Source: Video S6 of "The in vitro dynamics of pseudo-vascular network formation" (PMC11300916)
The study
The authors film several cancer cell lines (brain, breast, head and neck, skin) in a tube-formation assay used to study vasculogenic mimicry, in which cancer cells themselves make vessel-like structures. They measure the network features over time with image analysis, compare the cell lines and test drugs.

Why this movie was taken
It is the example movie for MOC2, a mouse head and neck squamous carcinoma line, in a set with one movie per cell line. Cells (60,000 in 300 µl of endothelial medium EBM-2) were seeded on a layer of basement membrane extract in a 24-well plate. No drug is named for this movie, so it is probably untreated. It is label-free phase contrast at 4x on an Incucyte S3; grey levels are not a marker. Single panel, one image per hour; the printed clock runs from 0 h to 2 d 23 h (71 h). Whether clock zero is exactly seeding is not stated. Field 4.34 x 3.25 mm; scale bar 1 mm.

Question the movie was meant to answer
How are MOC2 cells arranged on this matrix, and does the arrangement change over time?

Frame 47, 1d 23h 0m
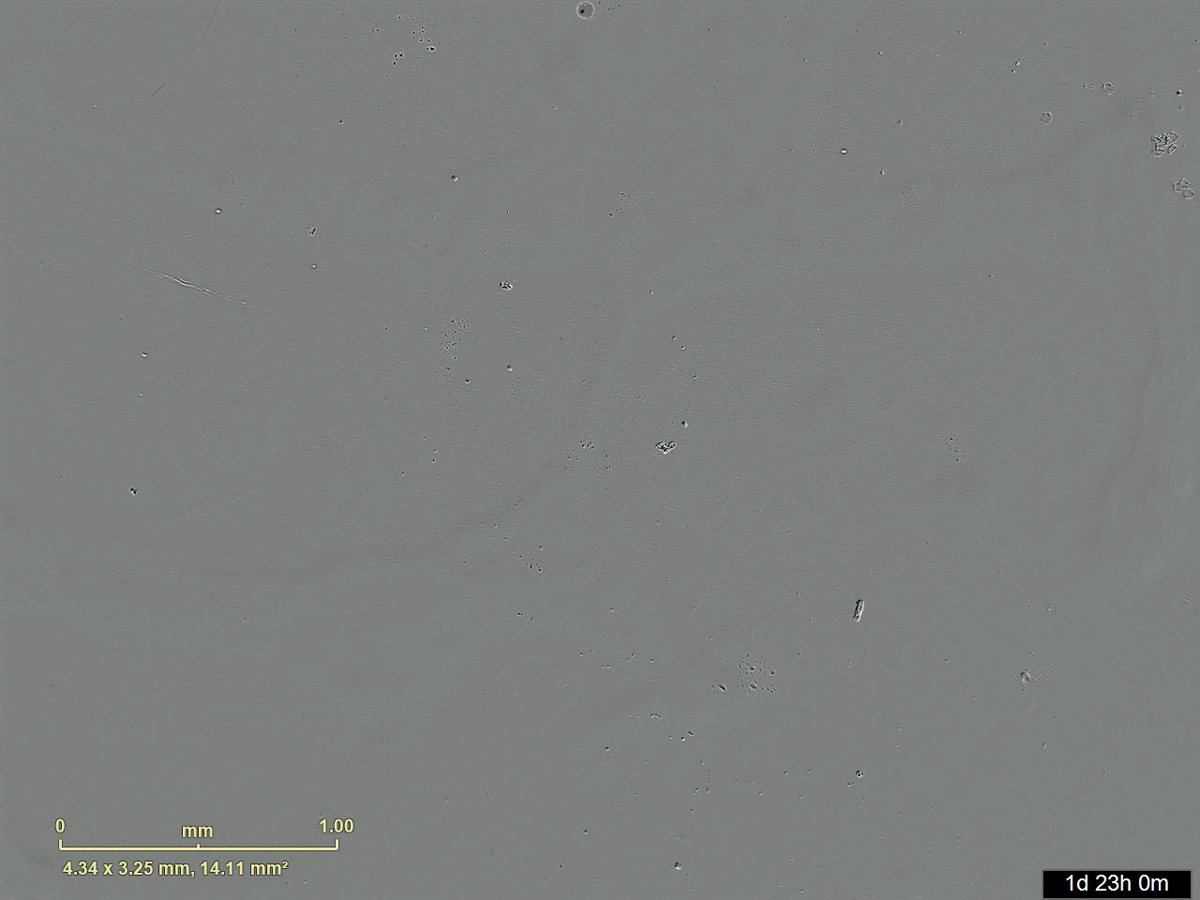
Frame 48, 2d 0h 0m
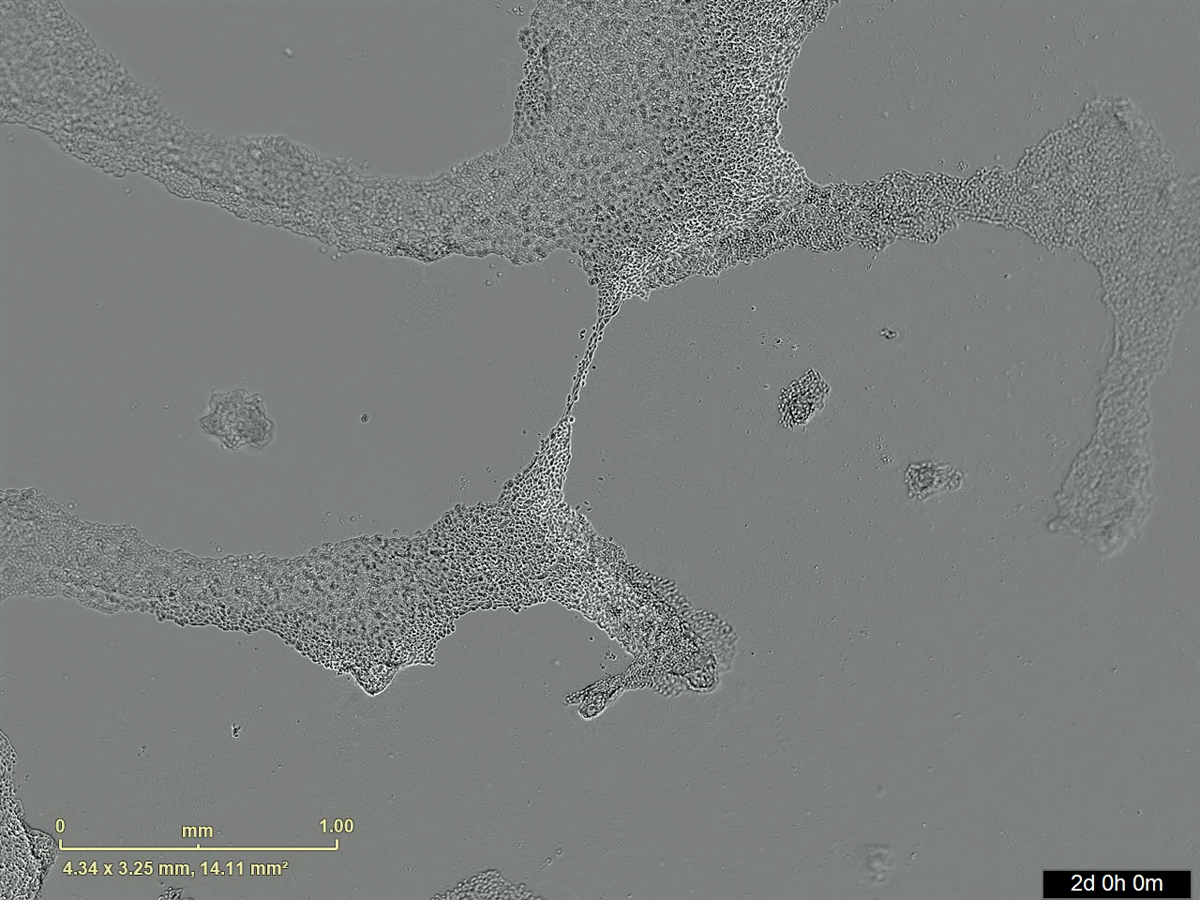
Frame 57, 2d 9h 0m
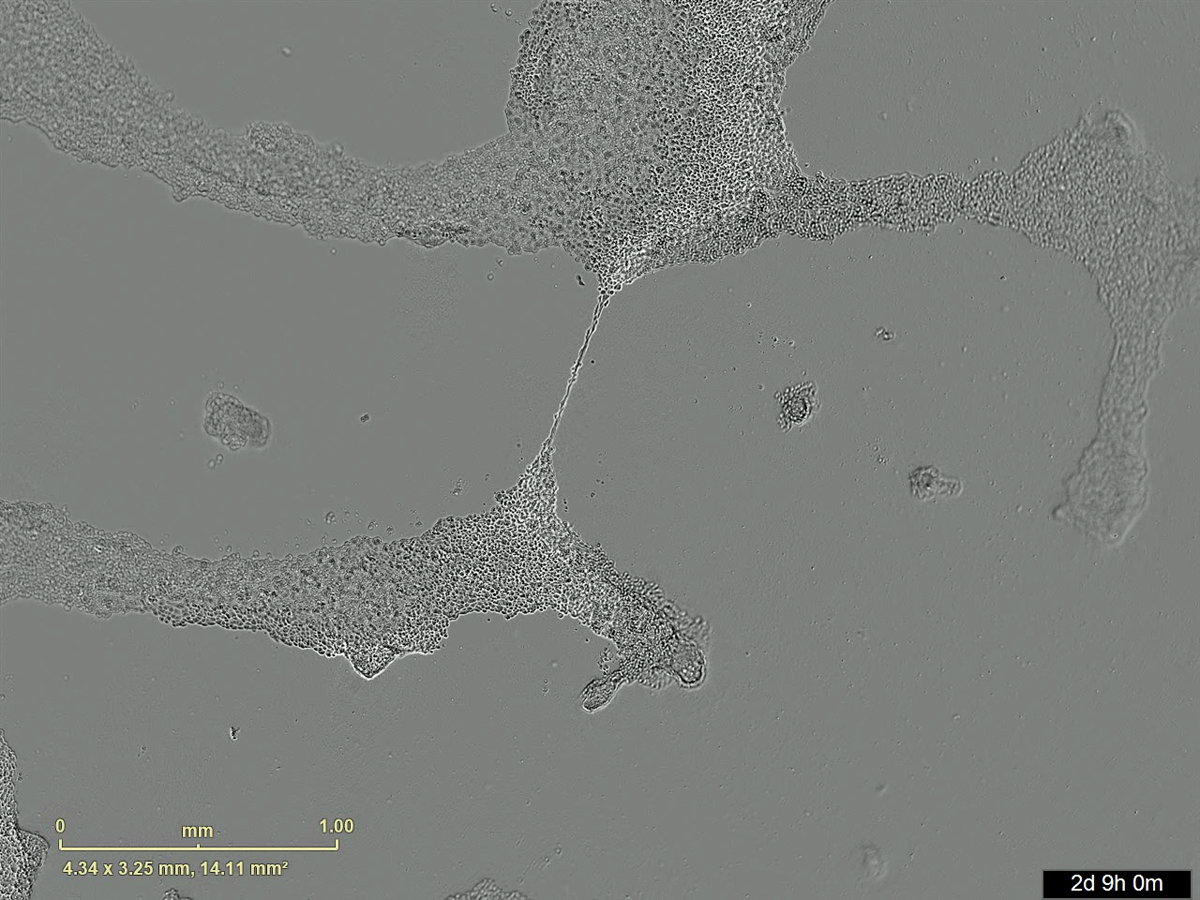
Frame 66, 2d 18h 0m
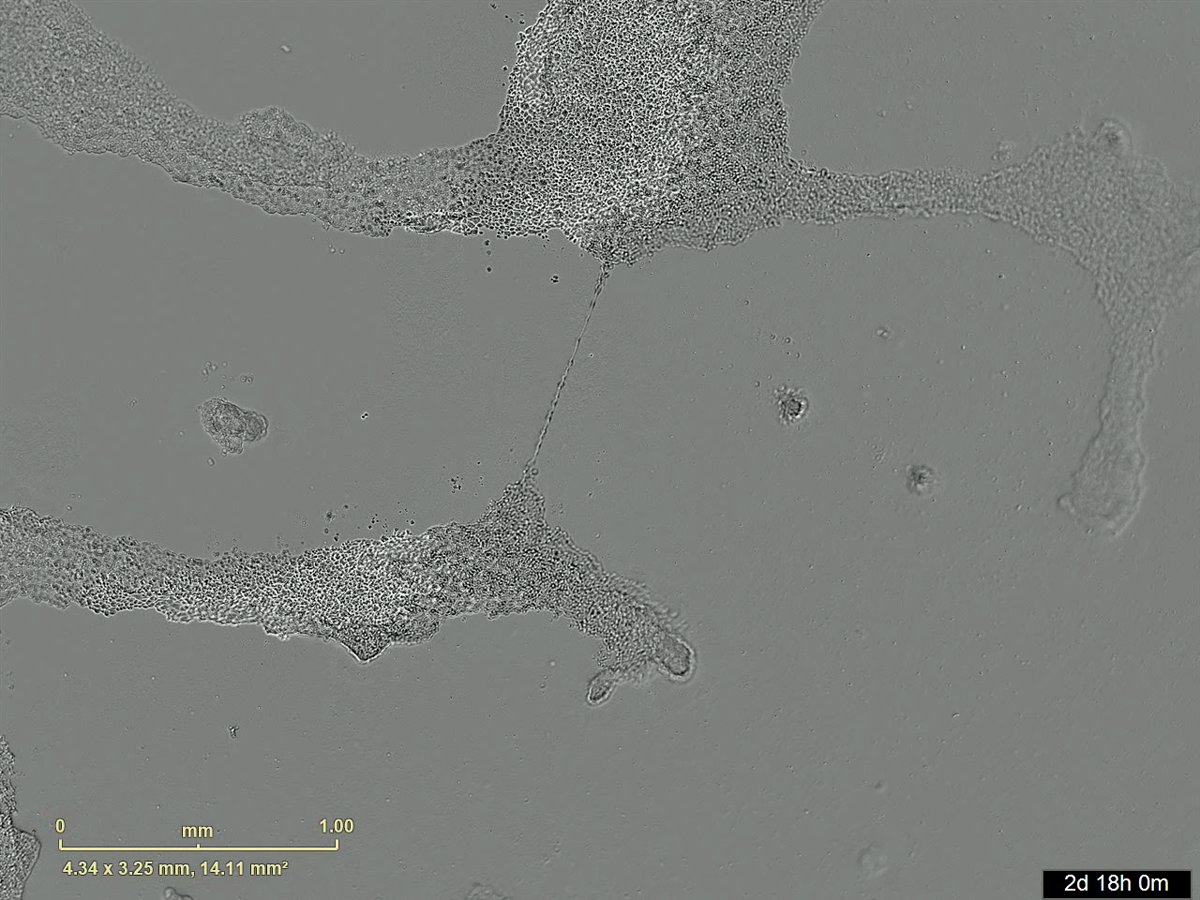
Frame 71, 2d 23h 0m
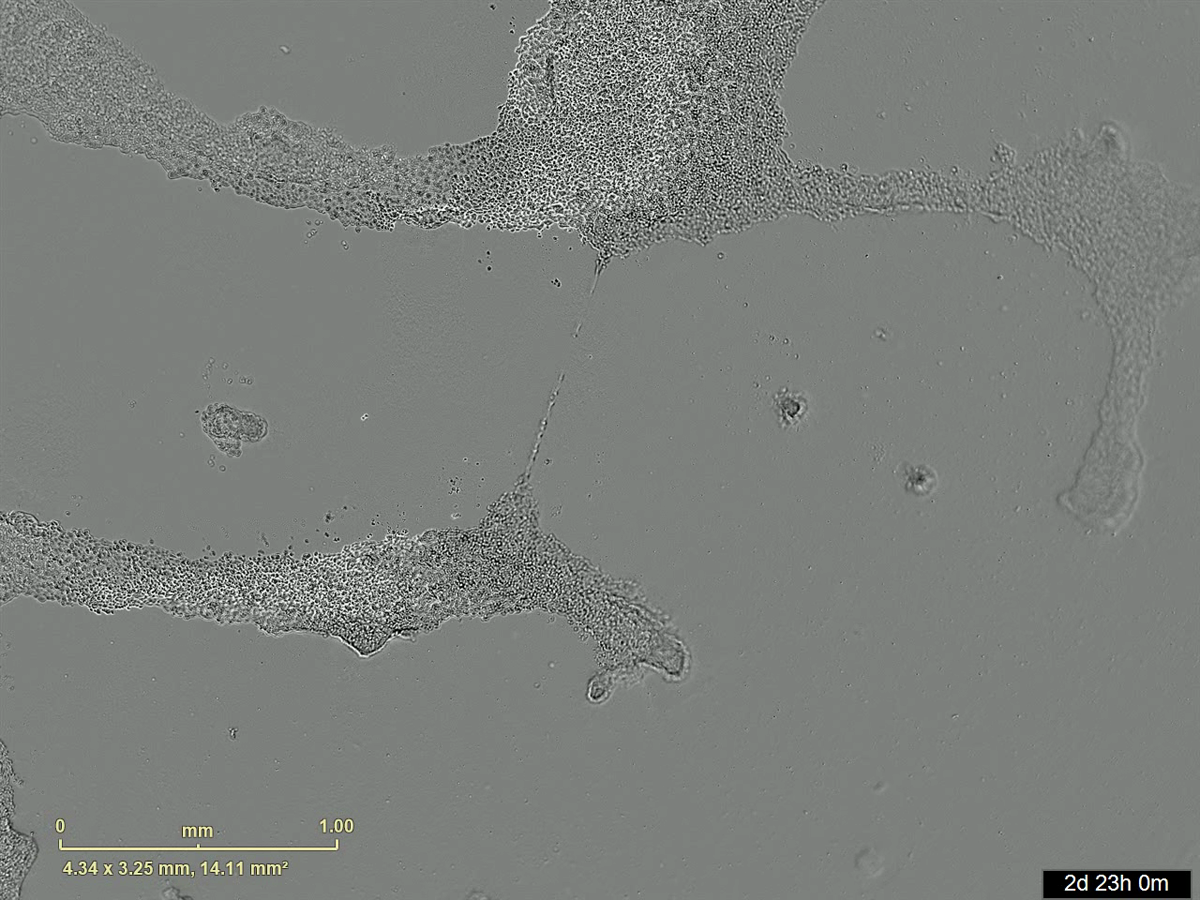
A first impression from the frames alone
Single-file strand separates into spaced cell bodies, and its gaps open without visible recoil. Seen: the strand is a nearly continuous file at 57 h. By 65-67 h it is a row of slim bodies joined by very fine links, and by 70-71 h gaps isolate one body near the upper root. The pieces stay in line. By contrast, the neck that broke at 17-19 h left tapered stumps that withdrew. Inference: cells slip apart while long thin processes or an aligned matrix fibre still carry load, or tension has already gone. A matrix cable laid down under a taut cell file could be a track that outlasts the cells, but this is a guess. A focus change at 70 h may hide thin links.

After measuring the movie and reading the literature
Thinning tumour-cell strand draws apart between hourly images
In one mouse tumour culture, the last cell strand joining two branches is drawn out until its cells sit apart on fine threads; no large snap-back is seen between hourly images, but lost focus leaves it unproven that the threads broke at all.

What cannot be claimed comes first. A break without recoil is not established: there is one strand, two late time points, and a focus change between 69 and 70 h. When the fine link seen at 69 h is put back digitally into the later gap at the contrast kept by a nearby debris dot, it would be seen if sharp, but missed at 70 h with one pixel of extra blur and at both hours with 1.5. The link may therefore still be there. On its upper side the 'isolated' body is still joined at 71 h. Frame 72 only repeats 71.

What is seen, in one of one strand, is a cell cord being drawn out. At 57 h it is a nearly continuous file; by 65-69 h it is a row of slim bodies on fine straight links. In the straightened, registered strand, cells above the middle move toward the upper root and cells below toward the lower root. The main space between bodies widens from 13 to 35 px at 67-71 h, about 20 µm per hour. Measured on cell bodies there is no jump at 69-70 h; at thresholds low enough to count the link itself there is one, of 10-16 px. A recoil of the bodies below about 10-18 µm, or one recovered within the hour, would escape notice.

The contrast with the neck that broke near 18 h rests on one event each. That gap grew three to five times faster, but its stump was a broad contracting cone that withdrew over hours and left faint lines.

'Tension already gone' fits poorly because the bodies keep moving apart. Slow yielding under continuing pull fits best, but is inferred. The matrix-track guess has indirect support in one 4T1-T movie: cells bead on at least three straight lines, and one line breaks to leave a curled filament roughly 270 µm long that persists for hours. Its curling shows stored tension, which speaks against a recoil-free thread. Nothing is stained, and no such line is found in the MOC2 gap.

The paper measures MOC2 at 4-12 h only and, in the parts read, does not describe strand failure. Narrow cords on Matrigel are known to break and retract by elastoplastic creep, and endothelial cells bundle long fibres with limited elastic recovery on synthetic matrix. What is left is a small new case: beading of one MOC2 strand before it may separate.

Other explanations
A) An aligned matrix fibre as track that outlasts the cells: about 30% in the MOC2 strand (can coexist with the best explanation). For: straight links; faint lines after the early neck broke; in 4T1-T 1 line, broken between 39 and 41 h, leaves a curled filament roughly 270 µm long with a cell clump, seen to 50 h. Against: no line found in the MOC2 lower gap, though a check shows a blurred one would be missed; no stain; the 4T1-T line curls on release, so it stored tension, opposite to 'no recoil'.
B) Long thin cell processes or retraction fibres: about 40% as the nature of the links. For: they fade as bodies part. Not separable from A at 4x.
C) The open gaps at 70-71 h are a focus or compression effect hiding intact links: about 45% for the lower gap, likely for the upper. For: dot contrast drops to 0.3-0.5, upper link present at 71 h, injected blurred link missed. Against: the space between bodies grows from 67 h, before the focus change.
D) Death or detachment of cells in the file: about 10%. For: debris nearby. Against: bodies stay aligned and are displaced.
E) A true difference in recoil between early neck and late strand: about 15%. Against: n=1 each; the neck's stump is a broad contracting cone that withdraws over hours and also leaves lines.

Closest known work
Nearest: PMC6834294 (opened, passages). On Matrigel, long narrow clusters 'eventually break and retract' and holes merge, explained as elastoplastic creep with breakage over hours; endothelial, fibroblast and carcinoma cells. Same: assay, slow failure of narrow cords. Left as new: single-file beading before separation and a small observed displacement, in one MOC2 strand; not described in the passages read.
PMC6327038 (opened, passages): endothelial cells bundle fibres; aligned fibres span up to 300 µm; limited elastic recovery after cell lysis on synthetic fibres. Same: matrix tracks with little recoil. Differs: network assembly, not strand failure.
PMC11525174 (opened, passages): stretched suspended MDCK sheets elongate several-fold and crack at cell contacts. Differs: external stretch, seconds to minutes, no matrix.
PMC13436786 (not opened): model of epithelial necking.
PMC11300916 (source paper, opened): does not describe it in the parts read.

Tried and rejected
Unregistered positions: rejected, shifts up to 5.5 px at 69-70 h. Maximum-contrast profile as gap test: too noise-prone; replaced by averaging along the strand with an off-axis null, which detects links at 64-69 h. Frame 72 as extra time point: duplicate. Proof of a broken link: fails the injection test with 1-1.5 px blur. 'No jump at any threshold': rejected, low thresholds give +10 to +16 px at 69-70 h. 'Isolated body': rejected on its upper side. Automatic neck gap after 21 h mixes noise and stump edges; not used. Searches 25 and 33 gave nothing relevant; 32 and 35 only loosely related papers.

